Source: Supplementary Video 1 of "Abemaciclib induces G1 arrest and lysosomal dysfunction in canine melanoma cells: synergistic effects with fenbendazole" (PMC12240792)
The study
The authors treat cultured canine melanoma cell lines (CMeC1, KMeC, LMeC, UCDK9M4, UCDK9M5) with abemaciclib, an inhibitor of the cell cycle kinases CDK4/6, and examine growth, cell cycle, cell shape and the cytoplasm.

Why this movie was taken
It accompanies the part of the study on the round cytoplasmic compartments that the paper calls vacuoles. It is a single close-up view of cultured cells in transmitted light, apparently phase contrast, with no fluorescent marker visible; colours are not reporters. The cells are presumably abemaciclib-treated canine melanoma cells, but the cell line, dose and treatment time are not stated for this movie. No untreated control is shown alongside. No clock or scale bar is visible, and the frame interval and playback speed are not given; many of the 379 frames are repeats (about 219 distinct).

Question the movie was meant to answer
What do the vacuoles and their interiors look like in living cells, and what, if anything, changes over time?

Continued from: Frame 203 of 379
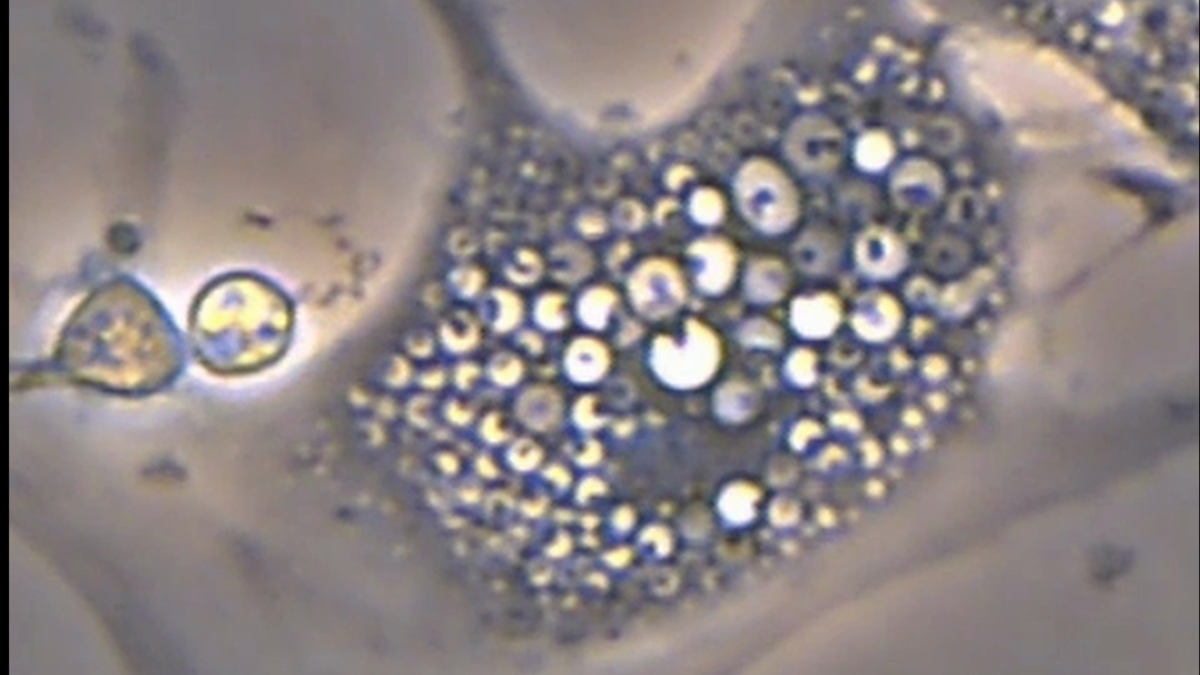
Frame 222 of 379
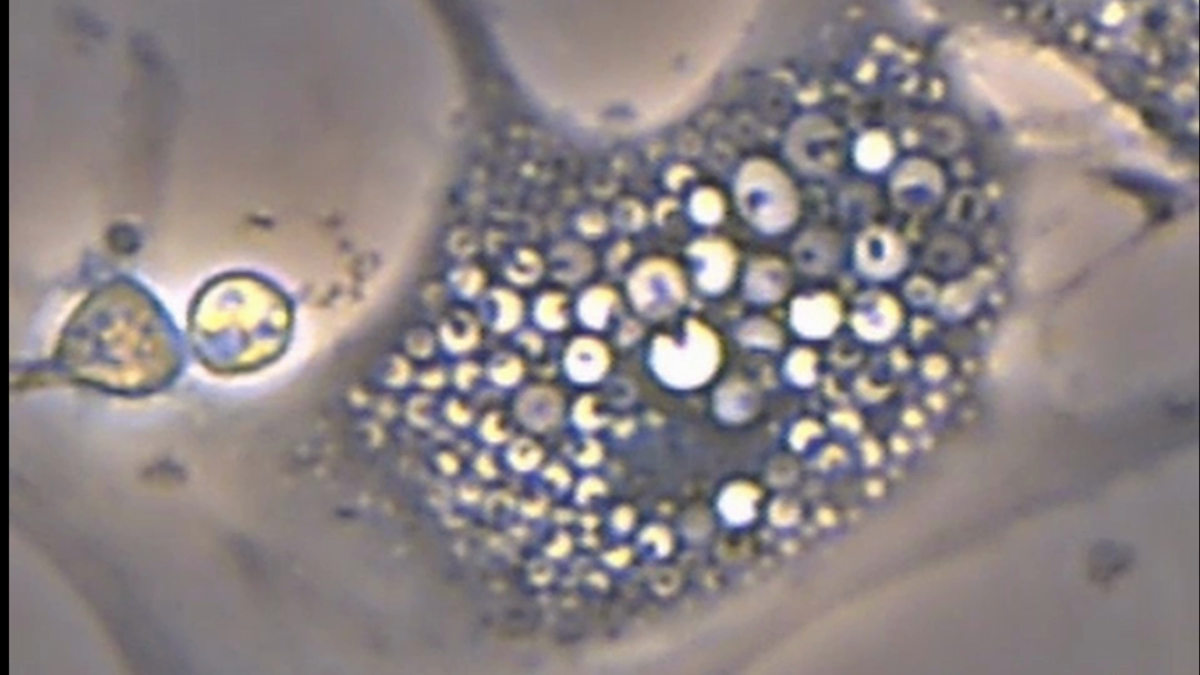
The vacuolated cell stays in its steady state, but the oval vacuole's dense body now makes one of its largest moves so far. It slides sideways by about a tenth of the vacuole's width, toward the wall on the small neighbours' side, and stands more steeply, while the surrounding membrane stays put. The body is therefore not pinned to one spot. A loose body in fluid, or one on a slack tether, could wander this far thermally, and nothing here requires a motor.

Bodies deeper in the cell are quieter. In the round vacuole next to the largest one the dense body keeps its shape and darkness, and the notch in the largest vacuole keeps its side, which fits material that is attached, wedged or held in a more viscous lumen. The small round neighbour's main dark patches keep their arrangement, with only small details between them flickering. I see no vacuole fusing, swelling or emptying, and the large cell stays spread.

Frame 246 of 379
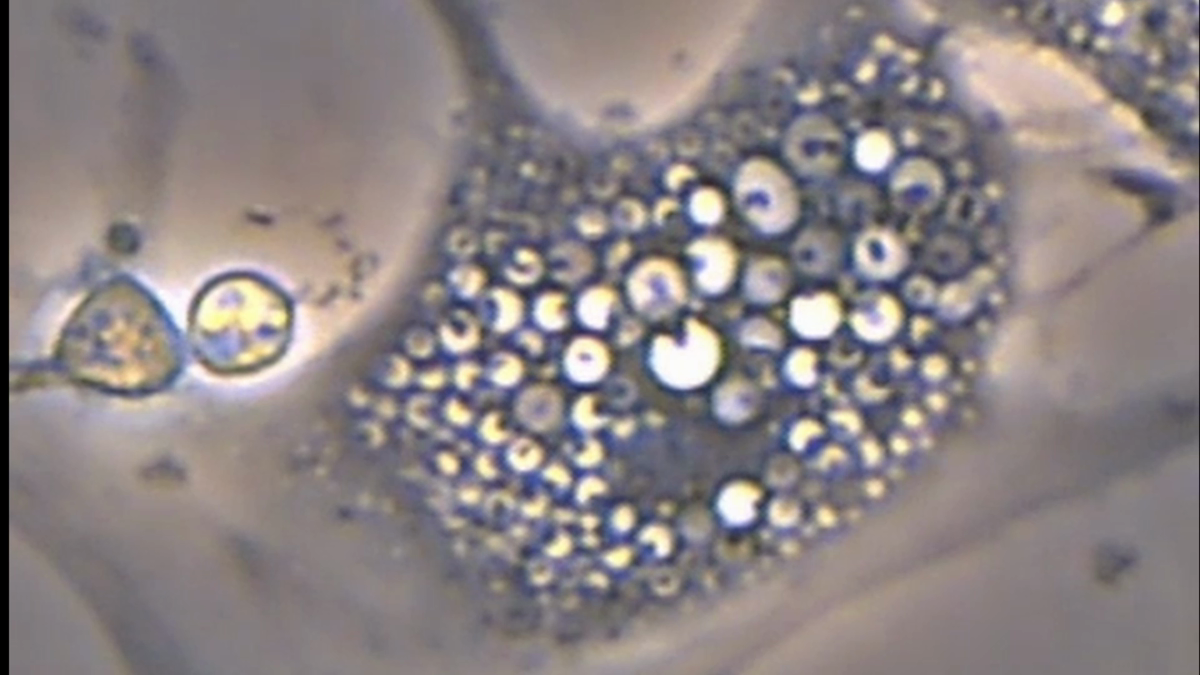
The vacuolated cell stays in its steady state while two dense bodies turn inside vacuoles that stay put. In the oval vacuole the body makes its largest turn so far, swinging by about 45 degrees from steep to nearly level while it stays close to the side wall it had reached. In the bright vacuole to the far side of the largest one, where a dark body is ringed by clear lumen, the body goes from upright to tilted by about 10 degrees, as it has turned before. It stays near the centre throughout, so it probably rotates thermally but is hindered from wandering, perhaps by a viscous lumen or fine tethers that phase contrast cannot resolve. A body resting on the vacuole's floor would also look central from above.

The broad body in the round vacuole near the upper margin also begins to tilt. The notch in the largest vacuole keeps its side, and the small round neighbour's dark patches keep their arrangement. I see no vacuole fusing, swelling or emptying, and the large cell stays spread.

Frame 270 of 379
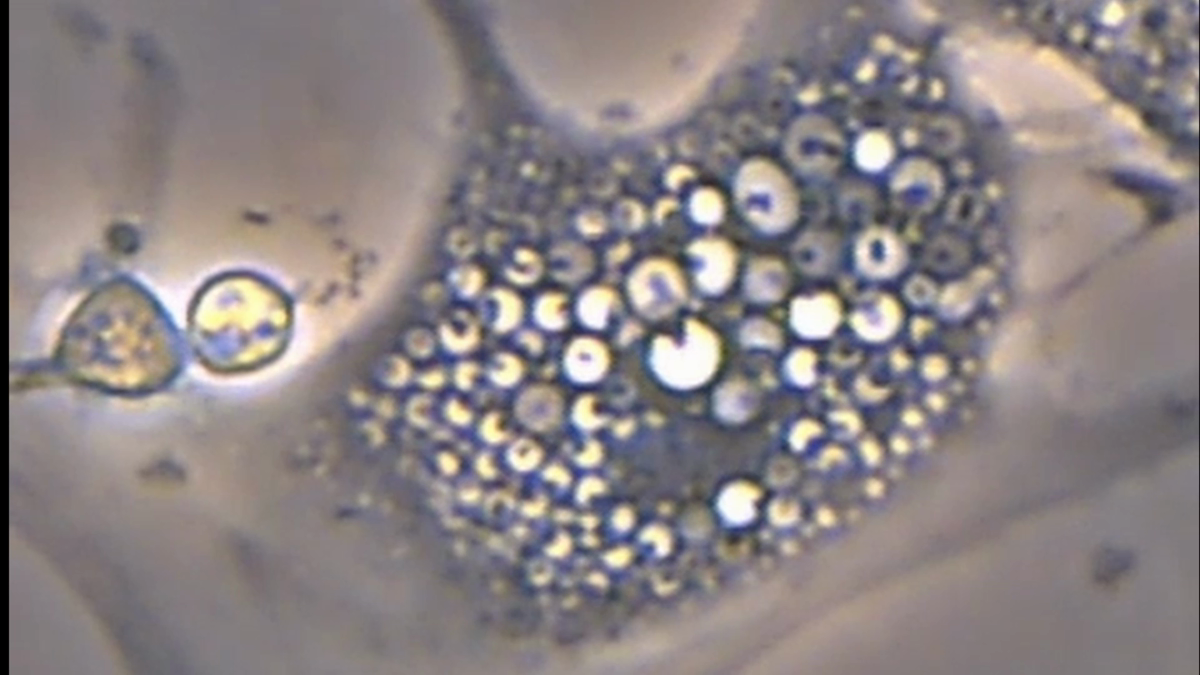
The vacuolated cell stays in its steady state, with loose material turning inside vacuoles that themselves stay put. The central body in the bright vacuole on the far side of the largest one goes from tilted back to more upright, still without leaving the centre, so its rotation is reversible and fits hindered thermal motion. The oval vacuole's body lies almost level and drifts slightly back from the side wall, and the largest vacuole's notch keeps its side. In the small round neighbour the main dark patches keep their places.

Even the small vacuoles toward the cell's margins make no directed runs that I can see. In other cells, small lysosomes and endosomes often travel in bursts along microtubules, driven by kinesin and dynein. Here crowding or size probably hinders such transport, although the interval may be too short to catch a run. I see no fusion, swelling or emptying.

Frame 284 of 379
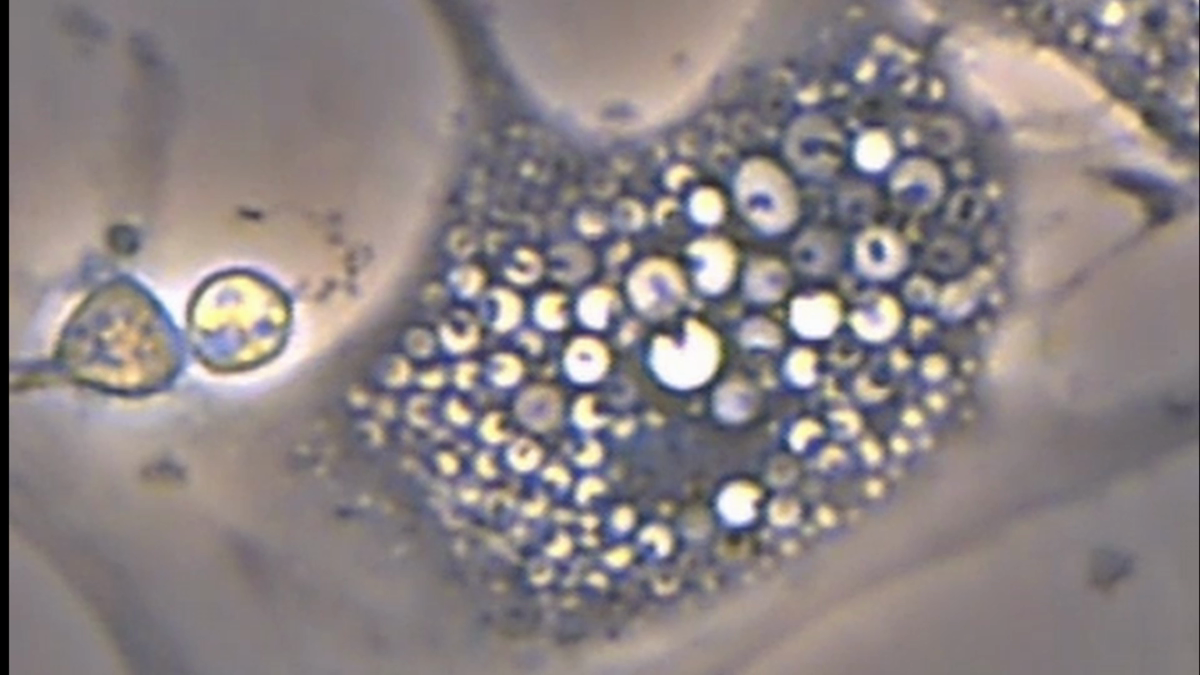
The vacuolated cell shows almost no change over this short interval: its vacuoles keep their size, shape and neighbours, and only loose contents shift. In the oval vacuole the dense body keeps its arched, nearly level form and tilts slightly. The central body in the bright vacuole beyond the largest one changes tilt slightly without wandering, and the largest vacuole's notch keeps its side.

Outside the large cell, the small round neighbour shifts as a whole by roughly 2% of its width, away from the large cell and toward its angular companion, which does not move. Its dark patches travel with it in the same arrangement. It is therefore probably only loosely attached, and a tug or a slight flow of medium could rock it, whereas the large cell and the angular one stay anchored. The rod-like speck nearby also drifts a little. I see no fusion, swelling, emptying or blebbing.

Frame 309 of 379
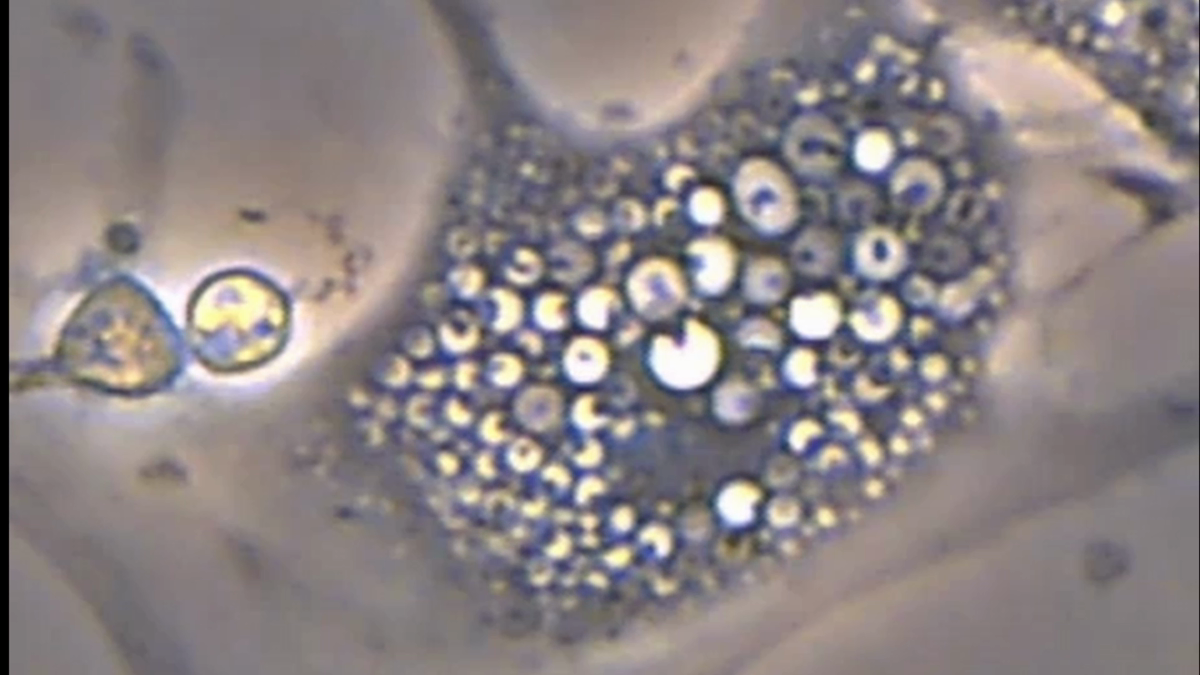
The vacuolated cell stays in its steady state, with only loose contents moving. In the oval vacuole the dense body tilts up again and moves back from the side wall and a little toward the cell margin. The central body beyond the largest vacuole slides sideways within its clear ring, its first clear change of place as distinct from a turn, and the largest vacuole's notch keeps its side. In the small round neighbour the dark patches keep their arrangement inside an unchanged outline.

Not every vacuole shows an inclusion: the bright round one near the upper margin, beside vacuoles with obvious bodies, has looked evenly clear throughout. A vacuole therefore probably does not need a large dense body to be swollen, which fits fluid drawn in osmotically better than a compartment simply packed with undigested material. Its body could still be hidden by saturated brightness or lie out of focus, and macropinosomes would also look clear. I see no fusion, swelling, emptying or blebbing.

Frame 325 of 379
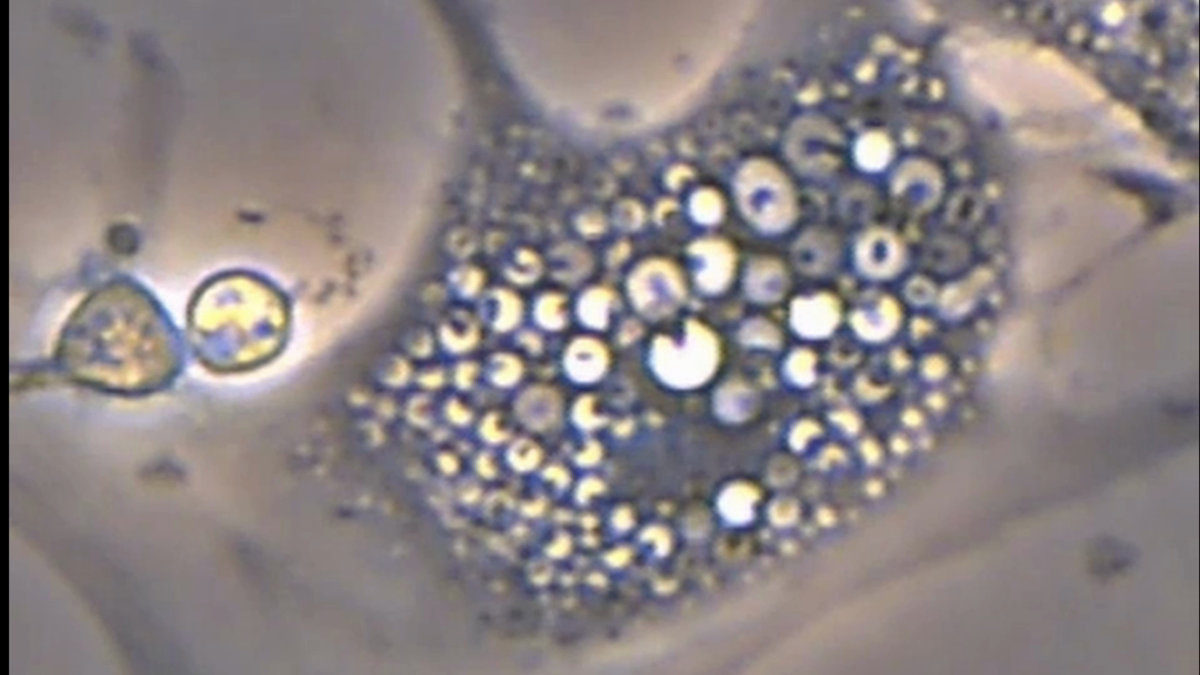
The vacuolated cell stays in its steady state, with only loose contents shifting. In the oval vacuole the dense body tilts a little further near its recent place, while the central body beyond the largest vacuole and the largest vacuole's notch barely change. In the small round neighbour the main dark patches keep their places.

Most of the vacuoles with visible contents hold one main body or notch, even the large ones. If the large vacuoles arose by many small, body-containing ones fusing, several bodies might be expected in each, unless these clumped or were degraded. Single bodies therefore fit swelling of individual compartments at least as well as the repeated fusion I suggested at the start, though bodies out of focus could be missed. I see no fusion, swelling, emptying or blebbing.

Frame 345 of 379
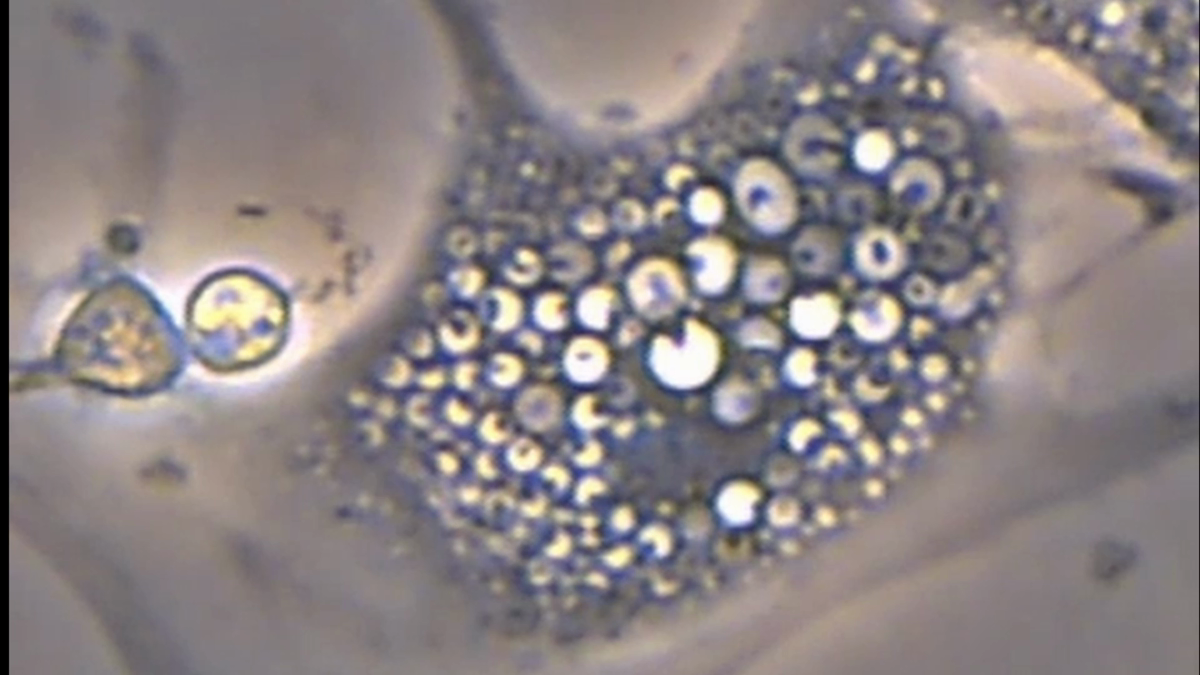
The vacuolated cell stays in its steady state, and nothing beyond small movements of loose contents is visible. In the oval vacuole the dense body slides again toward the side wall on the small neighbours' side, while the largest vacuole's notch keeps its side. I see no fusion, swelling, emptying or blebbing.

The small round neighbour shifts slightly as a whole, again away from the large cell, and carries its dark patches with it unchanged. Those patches have kept the same arrangement all along, so they are probably parts of the cell's fixed internal organisation, such as nucleus or dense cytoplasm, and not freely floating material. Its outline stays smooth and unbroken, so the cell has not lysed, but phase contrast alone cannot show whether it is alive. Nor can it show whether this cell's compartments share an origin with the large cell's vacuoles.

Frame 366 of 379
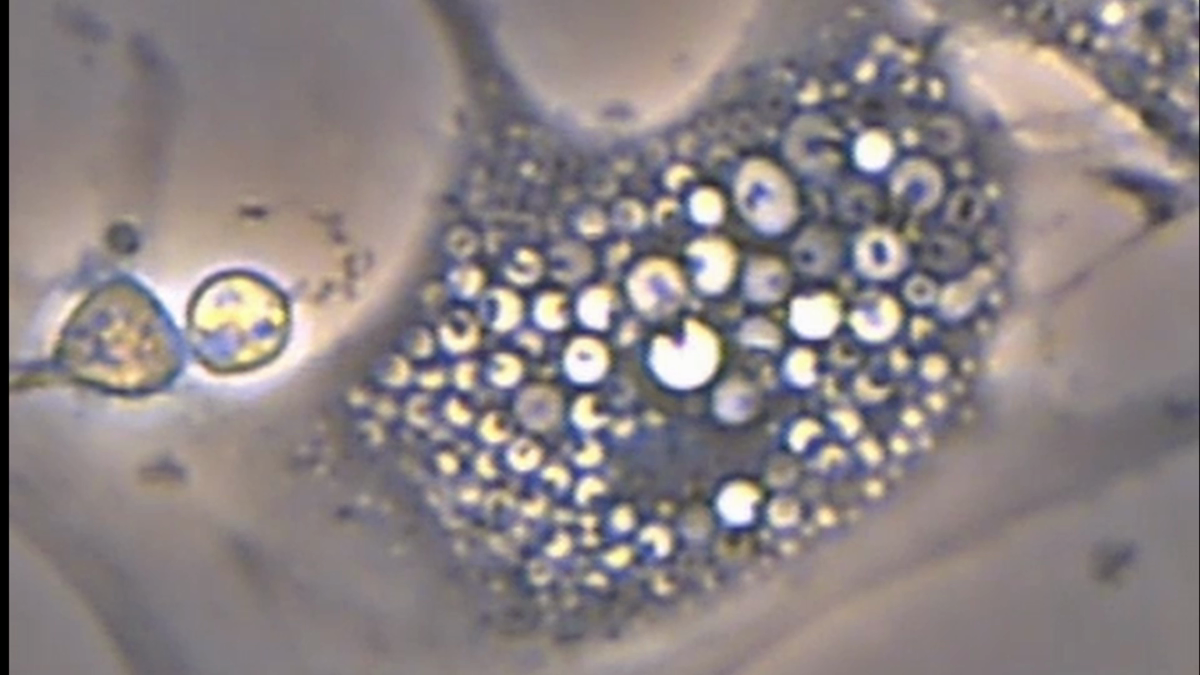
The vacuolated cell ends this interval as it began, its vacuoles keeping their size, shape and neighbours. In the oval vacuole the dense body stretches into a longer, steep form and lies closer to the cell margin than it did early in the movie, so its slow wandering now adds up to a visible change of place. The central body beyond the largest vacuole stays nearly upright, and the largest vacuole's notch keeps its side. The round vacuole near the upper margin shows a similar slow change: its body, a level band at first, now lies obliquely nearer the opposite side. In the small round neighbour, which rocks back slightly, the dark patches keep their arrangement.

Over the movie so far, the vacuoles behave as separate, membrane-bound compartments, some with mobile contents and others with material held at the wall. That is compatible with swollen lysosomes, but equally with other endosomal compartments. Without a membrane or acidity marker, an untreated control or a known timescale, the movie shows neither the vacuoles' origin nor that abemaciclib caused them.

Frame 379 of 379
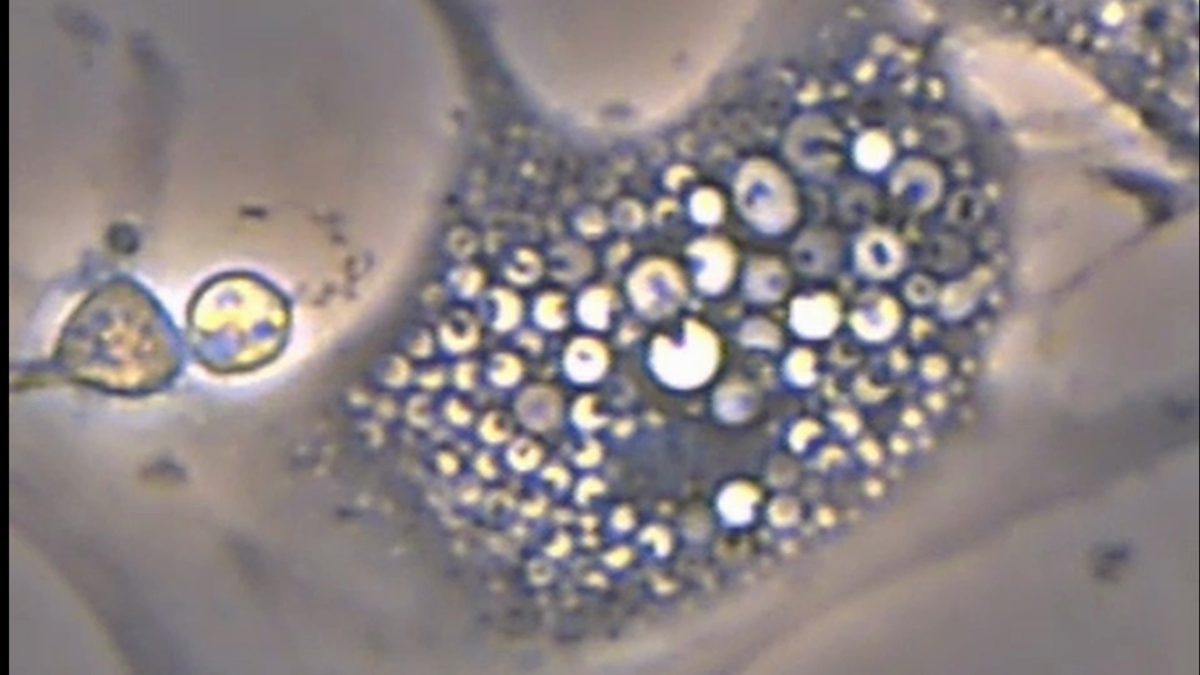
The vacuolated cell finishes the movie with the same vacuoles as at the start, keeping their size, shape and neighbours, but with some contents in new places. The oval vacuole's dense body edges further toward the cell margin and is now about an eighth of the vacuole's length from where it began. The small body in the bright vacuole on the small neighbours' side of the largest one changes tilt a little, and the largest vacuole's notch keeps its side.

Among the small vacuoles, several have notches that now face a different way from the first frame, so a dark crescent need not mean fixed attachment; many others still face as they did. In the small round neighbour the dark patches keep the arrangement they had at the start.

Across the movie, internal motion without visible fusion, swelling or emptying fits stable, fluid-filled compartments, probably swollen endosomes or lysosomes. Their formation, and whether drug washout would reverse them, lies outside this recording.

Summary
The large cell, presumably an abemaciclib-treated canine melanoma cell, is packed with separate, fluid-filled vacuoles, largest in its interior and smaller toward its margins. From other work, weakly basic drugs can become trapped in acidic lysosomes and swell them osmotically. That is a probable origin here, but palbociclib is trapped too (PMC6756094) without vacuolating breast cancer cells as abemaciclib does (PMC5546433), so another action, perhaps on PIKfyve (PMC11001778), may be needed; swollen endosomes or macropinosomes could also look similar. The vacuoles are already formed at frame 1, and those I could follow keep their size, shape and neighbours to frame 379, without visible fusion, swelling or emptying. The large ones measured change area by less than 3%.

Their contents are less static. In the oval vacuole the dense body slides and turns, most clearly between frames 203 and 246. In a pale vacuole near the upper margin a body leaves the wall and reaches mid-lumen by about frame 190. In the round vacuole beside that, a body shifts across about a quarter of the diameter over the whole movie. A central body turns in place, and several small vacuoles' notches change side. The largest vacuole's notch keeps its side throughout. This fits thermal wandering of loose material beside material held at the membrane. The large cell stays spread without blebbing. A small round neighbour rocks slightly as a whole, with its dark patches in a constant arrangement. Real elapsed time is unknown.

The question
The movie answers this partly. It shows clearly what the vacuoles look like: round to oval compartments, bright or pale, many holding a dense body or wall-side notch (frame 1). It also shows that some interiors move while the vacuoles stay put: compare the oval vacuole in frames 1, 222, 246 and 379, the pale one in frames 42 and 203, and the largest vacuole's fixed notch in the same frames. Frame 379 confirms that the population persists. Small focus changes could mimic some of the motion. The movie does not show how vacuoles form, what their membranes or contents are, whether they change over hours, or whether abemaciclib caused them.

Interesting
First, dense bodies are mobile in some vacuoles but fixed in others, and the notches face different ways. Some notches in small vacuoles move round to another side while others never do, so a crescent alone does not show attachment. I am fairly sure of the difference, unsure of its cause. High-speed imaging through depth, then electron microscopy of the same cell, could separate membrane whorls, melanin, attachment and overlap.

Second, the pale vacuole's body, lying at the wall facing the cell's interior at frame 1, moves one way inward by about a quarter of the vacuole's diameter, then stops in mid-lumen with a dark strand to the side wall. The lumen stays pale meanwhile. A slow random walk, a body swinging on a tether, or a change in depth could each do this; new condensation is less likely, since the dark material was already there. Imaging through depth with a LAMP1 membrane marker could distinguish these.

Third, closely packed vacuoles neither visibly merge nor make directed runs. Fusion or motor transport may be hindered, or the recording may be too short; my confidence in either explanation is low. Timed imaging with labelled lysosomes and microtubules, alongside untreated and washout cells, could distinguish these.

